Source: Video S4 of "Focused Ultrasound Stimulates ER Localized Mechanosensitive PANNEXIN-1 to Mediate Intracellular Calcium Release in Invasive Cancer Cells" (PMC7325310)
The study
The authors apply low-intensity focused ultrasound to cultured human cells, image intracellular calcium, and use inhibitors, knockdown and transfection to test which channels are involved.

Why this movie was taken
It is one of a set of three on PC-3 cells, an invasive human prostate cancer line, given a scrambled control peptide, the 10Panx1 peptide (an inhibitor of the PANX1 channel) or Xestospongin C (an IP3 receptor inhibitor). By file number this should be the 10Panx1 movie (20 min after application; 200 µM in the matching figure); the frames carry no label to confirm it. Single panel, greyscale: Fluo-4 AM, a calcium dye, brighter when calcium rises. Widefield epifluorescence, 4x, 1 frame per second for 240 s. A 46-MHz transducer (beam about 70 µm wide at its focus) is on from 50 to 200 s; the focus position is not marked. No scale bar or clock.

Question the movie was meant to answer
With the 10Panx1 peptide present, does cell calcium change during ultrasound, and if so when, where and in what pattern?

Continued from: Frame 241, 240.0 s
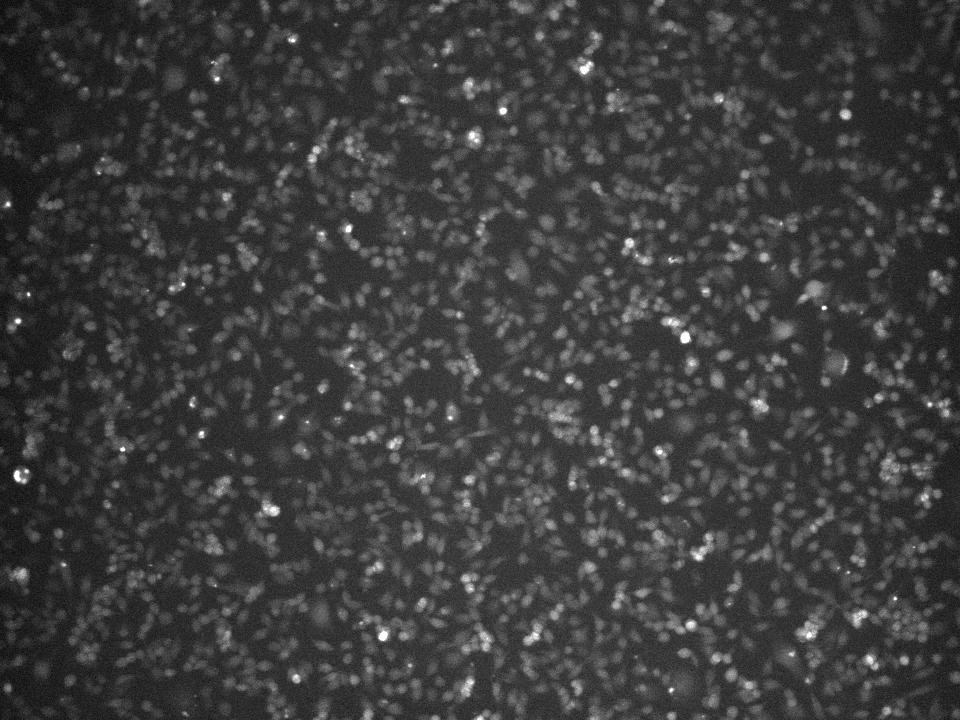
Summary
PC-3 cells hold cytosolic calcium low by pumping it out and into the ER. In other cells, force can open PANX1; released ATP then drives IP3 production and ER release. Here the cells rested until 50 s, apart from a few slow single-cell rises, and stayed almost silent for the first 15 s of ultrasound. From 65 to 70 s, cells scattered around the middle of the layer crept upward and then raised calcium steeply over 2 to 3 s. Recruitment outpaced recovery until about 86 s, reached far beyond a 70 µm focus, leaned to the right, and held a plateau to about 99 s. At that point more than two fifths of cells right of the middle, but only about a fifth of those around them, were clearly above rest. Single transients typically lasted 10 to 20 s, and no continuous front formed. From about 100 s recovery led. From 125 to about 208 s the cells kept a low, scattered rate of more than one transient per second, now including the left of the layer and cells firing a second time. Within about 10 s of switch-off this firing nearly stopped. A diffusing or streaming messenger crossing separate thresholds, with partial adaptation or thinning of the messenger, is my best reading, not a demonstrated mechanism.

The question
Yes, calcium changes during ultrasound. The first steep rises come at 65 to 70 s, the most cells are active at 86 to 99 s, and low-rate firing persists until shortly after 200 s. The pattern is scattered, asynchronous transients, densest right of the middle. The unmarked focus prevents measuring distance from the stimulus. On PANX1, the companion movies help. Counting cells that rose by at least half before 130 s, about 21% responded here, against 71% with scrambled peptide, 23% with PANX1 knockdown against 93% with control siRNA, and 8% with Xestospongin C. One per cent of cells had responded by 66 s here and 56 s with scrambled peptide (76 s with knockdown, 58 s with its control). The peptide movie therefore shows a smaller, later response that was not abolished, which fits a PANX1 contribution. This is one dish per condition, with no shown replicates. At 200 µM the peptide only about halves PANX1 activity and also inhibits Cx43 hemichannels (PMC10380488), so the remaining response may reflect incomplete block or another route; the similar knockdown result makes PANX1 the likelier target.

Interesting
First, the burst fades during continued stimulation, yet weak firing continues until switch-off. I am confident of both, not of the cause of the fade. Cells that fire twice argue against simple store depletion in them, leaving receptor desensitisation or messenger loss. Adding ATP at 130 s, or pausing and repeating ultrasound, would help separate these; ionomycin in calcium-free medium would test the stores.

Second, responders sit beside silent neighbours. This sparseness is clear, and could reflect differing P2Y receptor levels, ER stores or cell-cycle state. Repeating ultrasound would show whether the same cells respond; a graded ATP dose and receptor staining afterwards would test sensitivity.

Third, some rounded cells shift in the very second ultrasound starts, one by about its own diameter while attached neighbours stay put, and similar shifts occur in companion PC-3 movies. Force or flow probably reaches cells widely, so streaming might carry messenger or stimulate cells directly. In untreated PC-3 cells the wave crossed a cell-free gap and did not need gap junctions (PMC5545605), which favours a messenger. Tracer beads would map flow, and apyrase, which degrades ATP, would test whether distant responses need it.

